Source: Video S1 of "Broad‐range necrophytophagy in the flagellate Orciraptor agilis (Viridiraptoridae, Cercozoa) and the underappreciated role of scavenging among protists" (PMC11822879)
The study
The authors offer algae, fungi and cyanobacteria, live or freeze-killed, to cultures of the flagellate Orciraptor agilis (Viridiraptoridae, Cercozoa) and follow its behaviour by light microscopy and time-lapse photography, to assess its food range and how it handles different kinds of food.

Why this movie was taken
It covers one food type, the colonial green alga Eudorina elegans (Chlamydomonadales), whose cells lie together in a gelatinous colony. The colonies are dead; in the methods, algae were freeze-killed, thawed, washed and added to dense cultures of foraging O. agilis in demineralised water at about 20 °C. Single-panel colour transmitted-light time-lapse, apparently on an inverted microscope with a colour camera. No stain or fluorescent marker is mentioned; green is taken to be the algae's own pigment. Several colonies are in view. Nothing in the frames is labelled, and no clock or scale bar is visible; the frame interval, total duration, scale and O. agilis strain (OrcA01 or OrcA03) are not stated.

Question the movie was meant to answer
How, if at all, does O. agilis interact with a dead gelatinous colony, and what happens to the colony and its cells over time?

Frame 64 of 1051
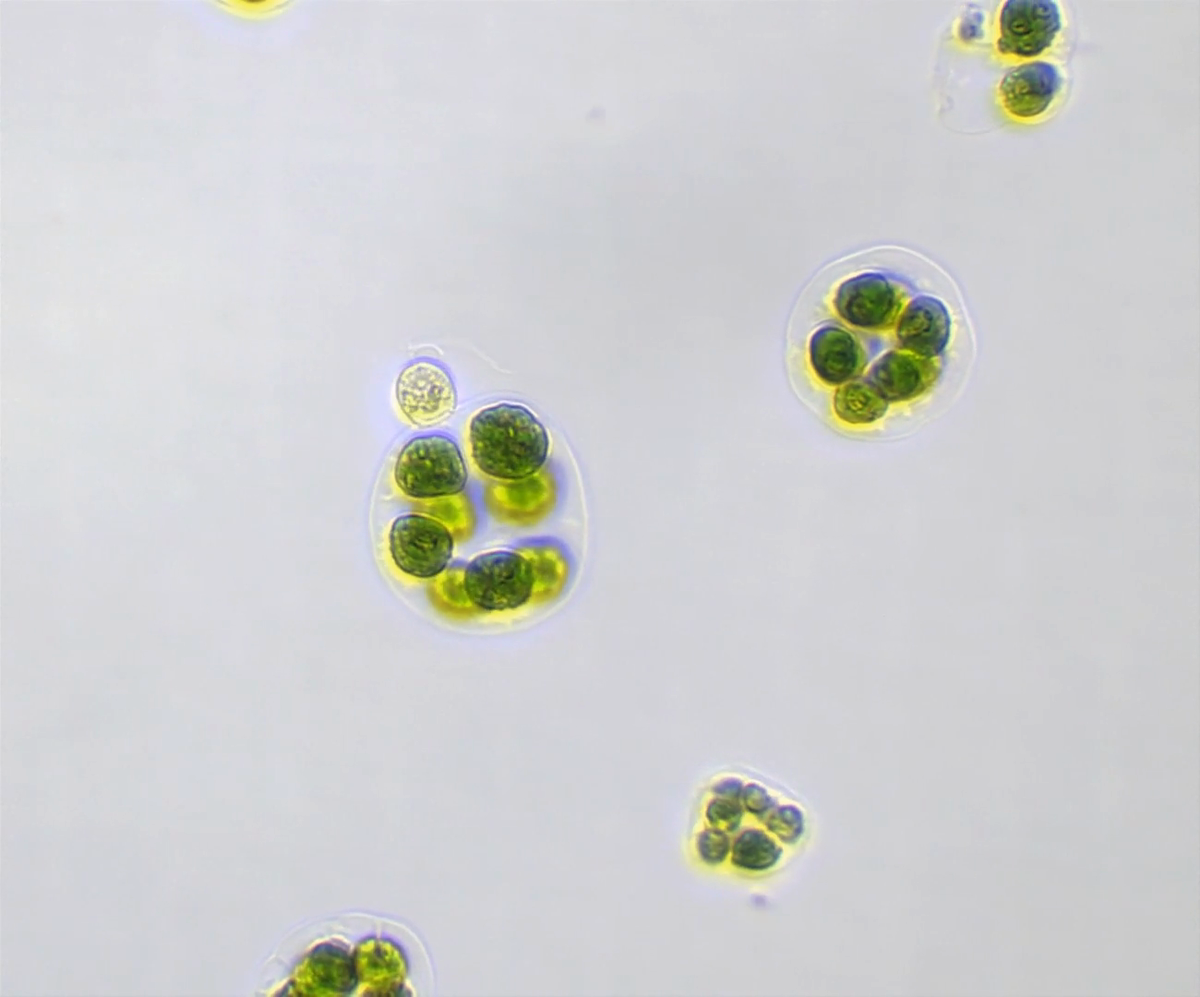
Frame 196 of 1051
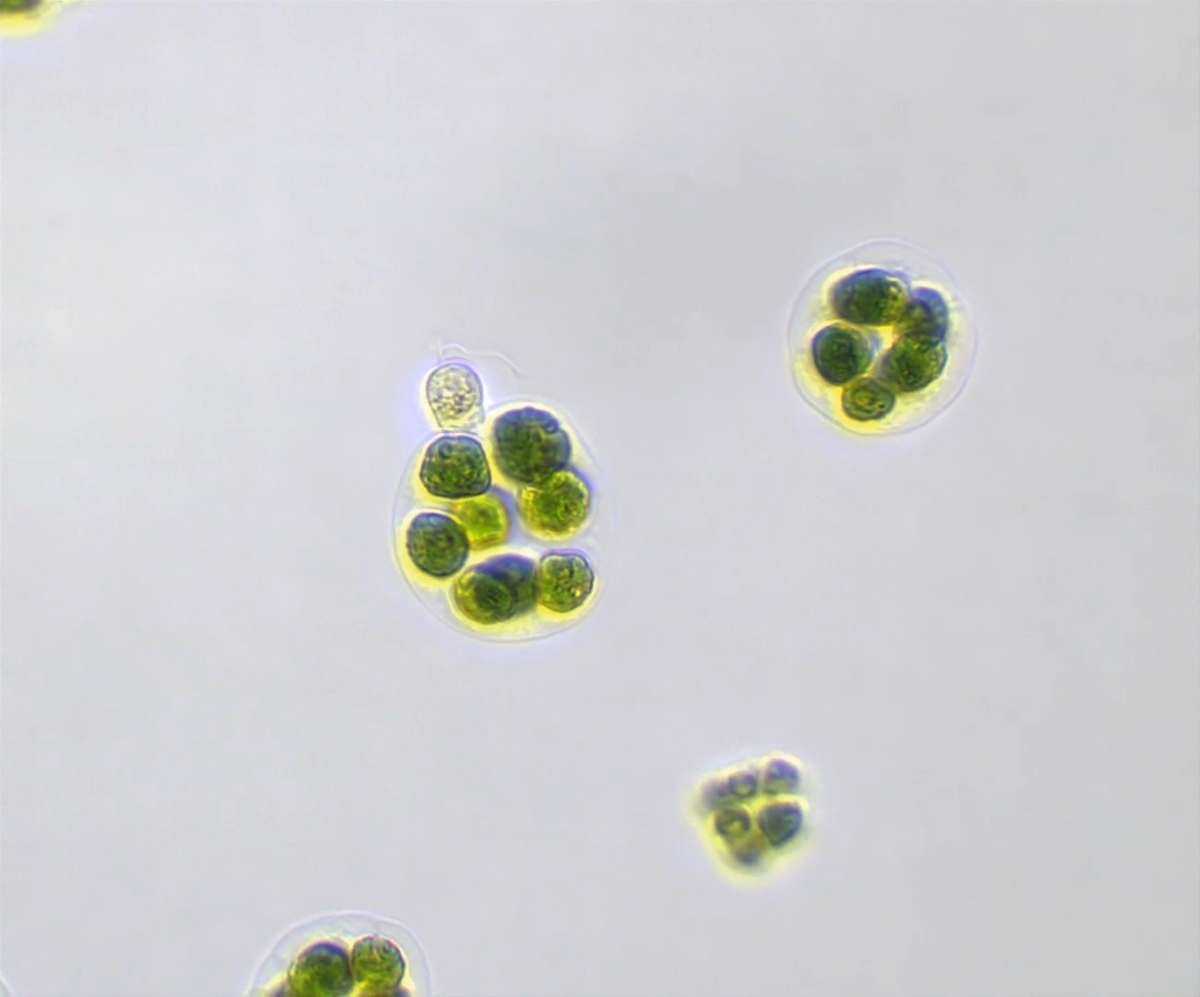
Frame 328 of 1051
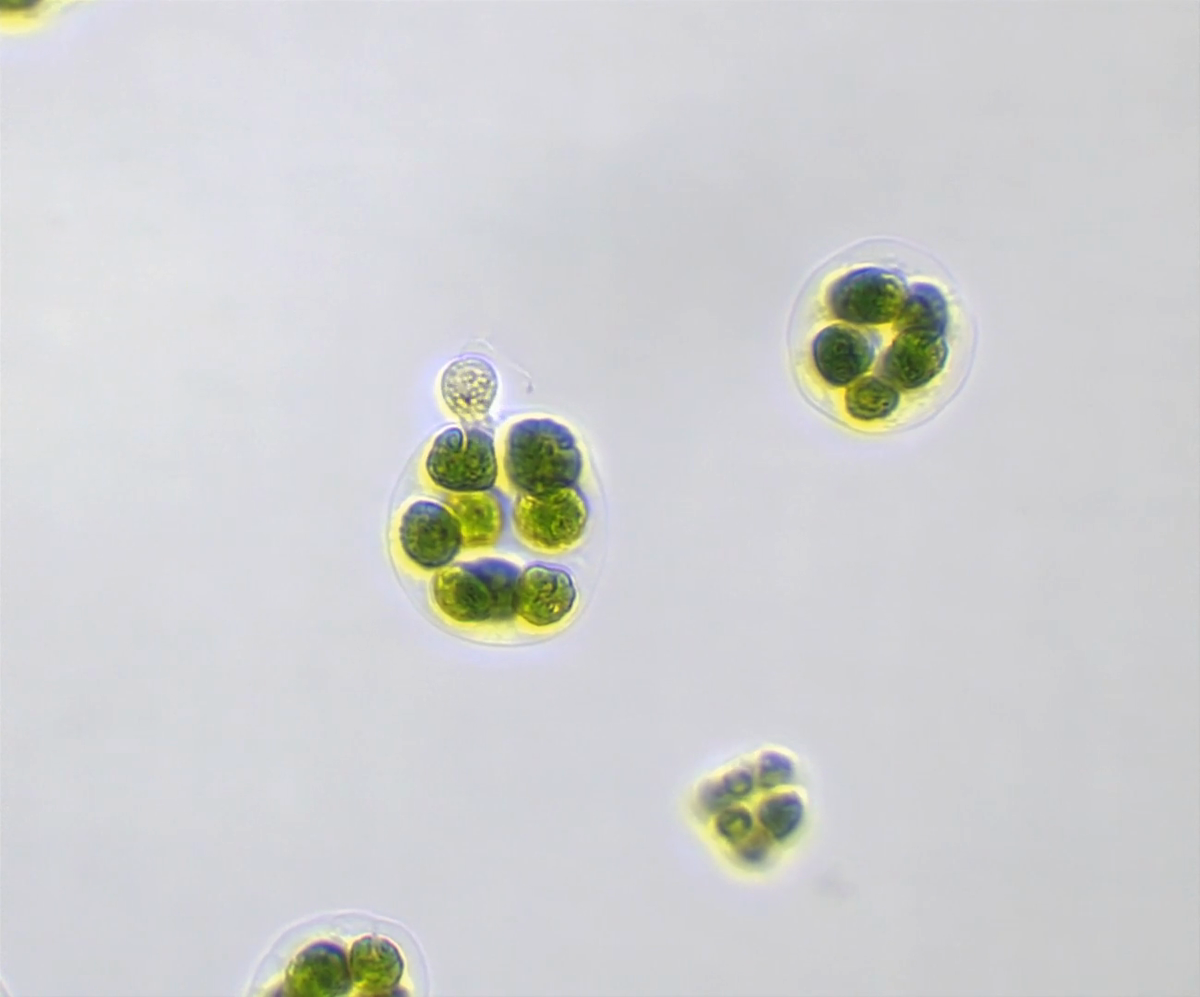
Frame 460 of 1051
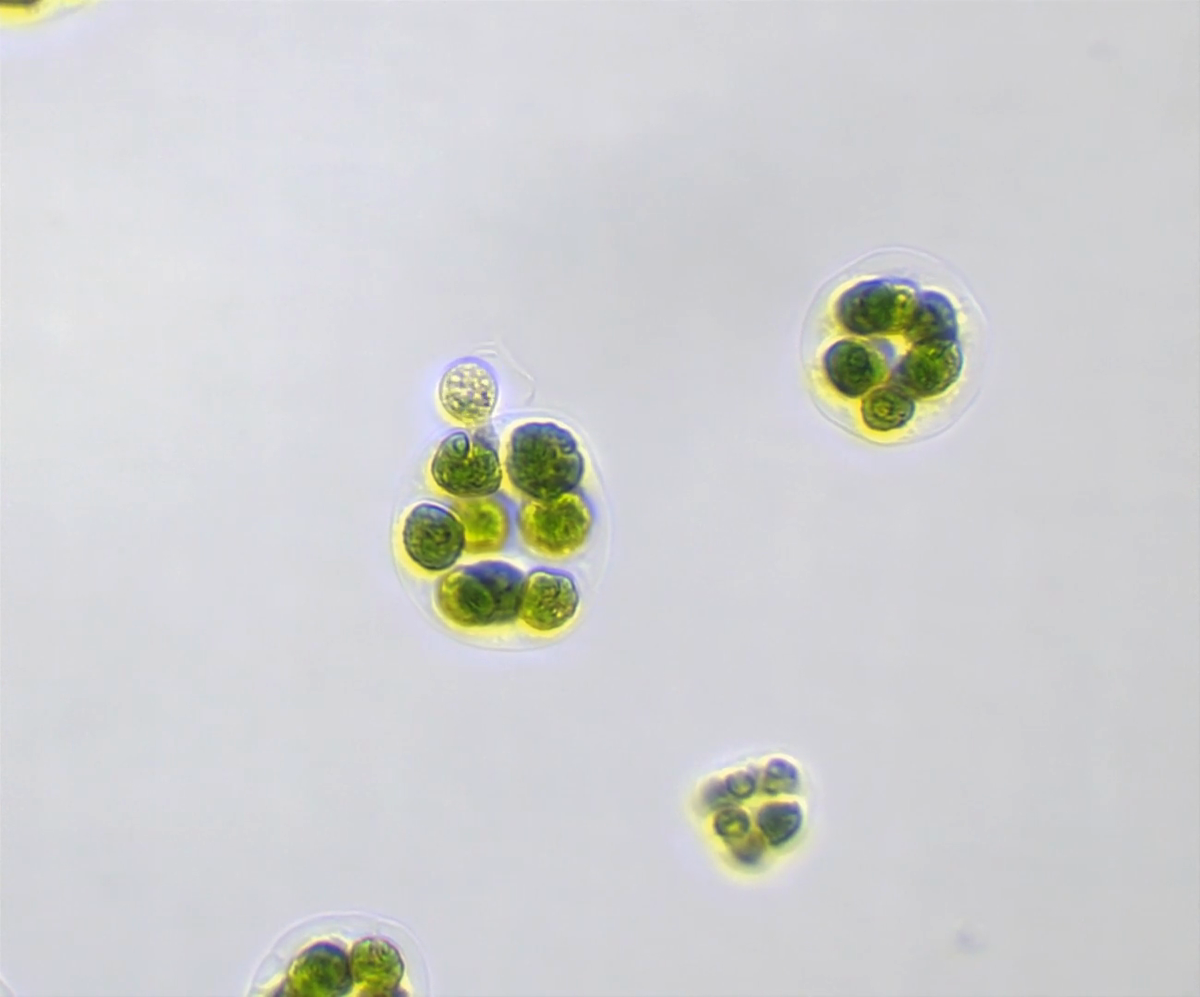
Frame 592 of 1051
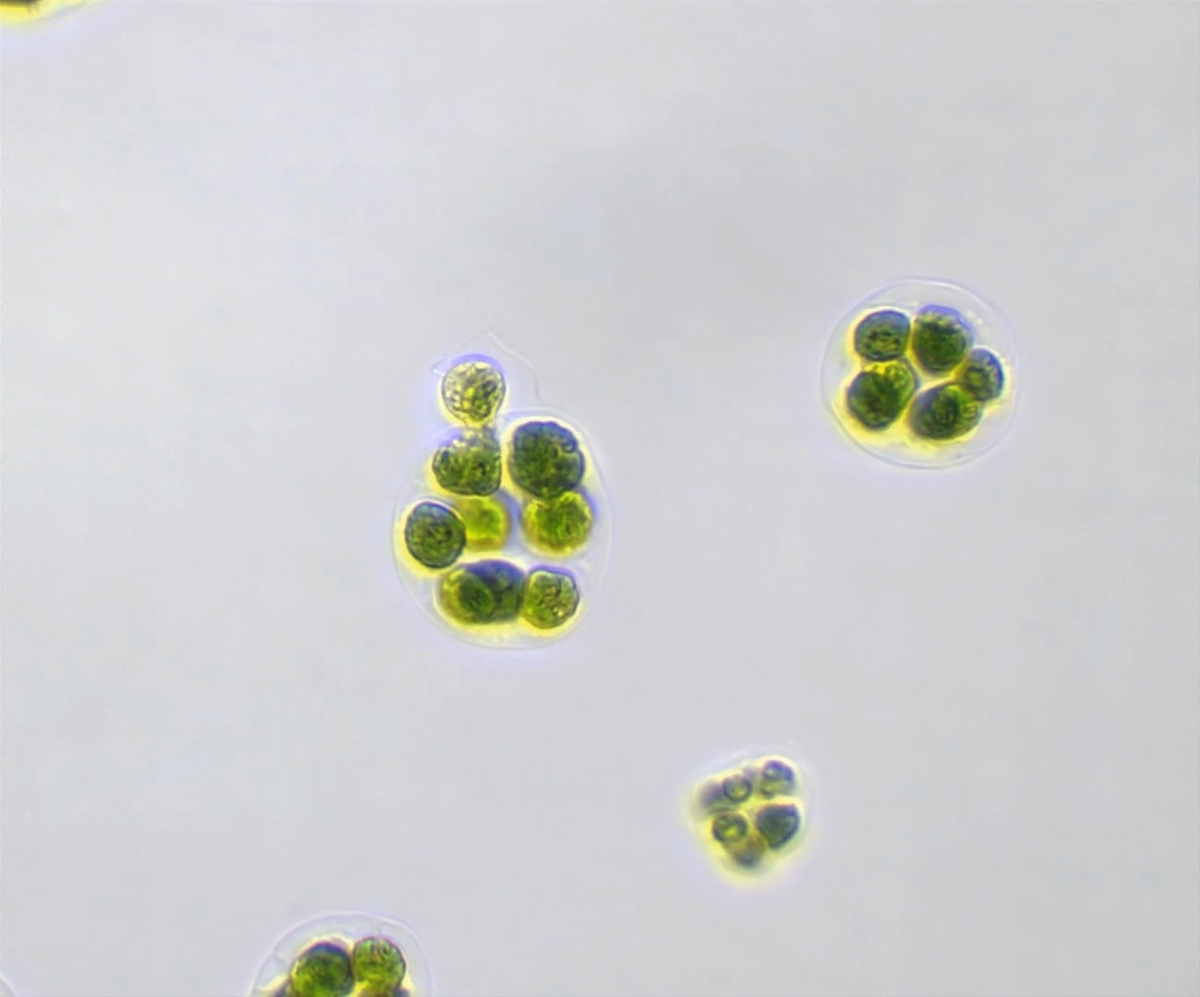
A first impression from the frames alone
One flagellate reaches a single dead alga through the gel with a clear, finger-like pseudopod. Seen: the granule-free base of the flagellate narrows to a neck, and a clear finger-shaped furrow opens in the algal surface within about ten frames. The furrow stays open for more than 100 frames while the cell body remains outside the colony. Established: Orciraptor is known for dissolving cellulosic walls, whereas the volvocine matrix is mainly glycoprotein. Inference: its entry method also works on a gel, by local digestion, by pushing through a soft gel, or through a weak spot left by freezing.

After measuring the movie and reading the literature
Scavenger feeds on algal cell through gel hole
In the one attack filmed, a scavenging flagellate stays outside a dead algal colony, a furrow opens in the nearest cell beneath it, and green cell contents then pass up its clear neck, which the source paper already reports.

Orciraptor agilis is a flagellate that scavenges dead algae by making a hole and drawing the contents out. This movie shows one such attack on one cell of a dead Eudorina colony. Three things cannot be tested in it: how the gel was first entered, because the flagellate is attached from the first frames; whether gel is dissolved or pushed aside; and whether a pseudopod lies inside the furrow.

The observation itself is real. The flagellate's flat, clear base faces the nearest alga at the gel edge. At frame 303 a bright furrow appears in that alga beneath the narrowing neck. Its strength rises from 18-22 to 84 by frame 329, about 26 frames rather than ten, and it deepens until about frame 500, lasting some 210 frames with dips on the way. The same measure doubles in the attacked alga and in none of three other algae in the colony, although the right neighbour rises slightly and the left is noisy. Focus shifts at frames 335 and 385 do not cause it.

Feeding follows. The green fraction of the flagellate is at most 2% until frame 421, 6-11% over frames 441-541, and up to 27% by frame 621. A lobule of the alga goes up the neck at about frames 565-575, and the flagellate leaves by about frame 955. Because green matter enters before that lobule, I withdraw my earlier statement that the lobule is removed first.

The finger-like pseudopod needs a narrower claim. The bright line follows the rim of a lobule already visible at frame 81 and has the yellow colour of the halo at algal edges, though dimmer. The visible neck is at the alga's top right. That a pseudopod opens the furrow is inference.

The source paper describes this event for this movie: a lysopodium, lysis of the outer mucilage, perforation of single cells within about 30 minutes, and extraction with the main body outside the colony. Figure 4A matches the sequence; Figure 4B,C show lectin-stained holes and a displaced flap, with 5-10 micrometre holes (n = 9) in the text. Figure 1 lists dead Eudorina as good food and live Eudorina as untouched. The Discussion makes the same contrast between plant-like walls and glycoprotein mucilage. An earlier paper shows pseudopodia passing through a wall hole in a desmid while the body stays outside.

Video S2 shows another feeding mode, so the furrow repeats in none of one other movie. The finding is confirmed once and already published; interest is low.

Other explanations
1. Mechanical pushing through soft gel without lysis. For: the movie cannot exclude it, and the paper stains a flap of displaced mucus. Against: discrete 5-10 um holes, n = 9; ring-shaped lysis on another prey. About 9%.
2. A pre-existing gap or freezing weak spot. For: contact precedes filming. Against: the paper found several discrete holes with flaps; the visible outline elsewhere looks continuous. About 6%.
3. The line is a fold or cleft, not a pseudopod lying in the alga. For: it follows a lobule's rim visible from f81 and has halo-like colour. Against: nothing in this movie decides it. About 60% for the line itself; a cleft could still be opened by a pseudopod, so this is compatible with the best explanation and the figures do not sum.
4. Spontaneous cracking of a dead alga. Against: 0 of 3 other algae show it, and the right neighbour has a similar lobule but no furrow. About 3%.
5. Focus or drift. Excluded as the cause.

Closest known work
PMC11822879 (source, opened): same event and same interpretation; only the cleft's geometry and timing are not described.
PMC9721047 (opened in passages): Orciraptor on the desmid Actinotaenium forms an F-actin-rich lysopodium, deposits a GH5_5 cellulase ring, then sends pseudopodia through the hole while the body stays outside. Same manoeuvre; differs in the cellulosic wall and a process of at least 4 h.
PMC11358034, PMC11893160 (not opened, abstracts): vampyrellid amoebae extracting algal contents; other predators and prey.
Left as new: only that, in one alga, the furrow follows an existing lobule.

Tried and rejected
Rejected: 'the lobule is removed first'. Rejected: chroma in a fixed window as the main transfer measure, since the flagellate moves and the attacked alga's own window also changes; replaced by a segmented green fraction, whose area also varies (5154-6447 px) and whose mean green-minus-red barely changes (-1.3 to 1.8). Against a clean reading: furrow strength dips at f361 and f421, the control strip is unsteady, the left alga's score is noisy and the right neighbour's rises 18.5 to 23.4. The first registration run failed and was repeated. Neck width was not measured. The gel view could not separate lysis from displacement. Volvocine predator search: no relevant feeding study. A frame interval of about 5 s from Figure 4A is matching by eye only.

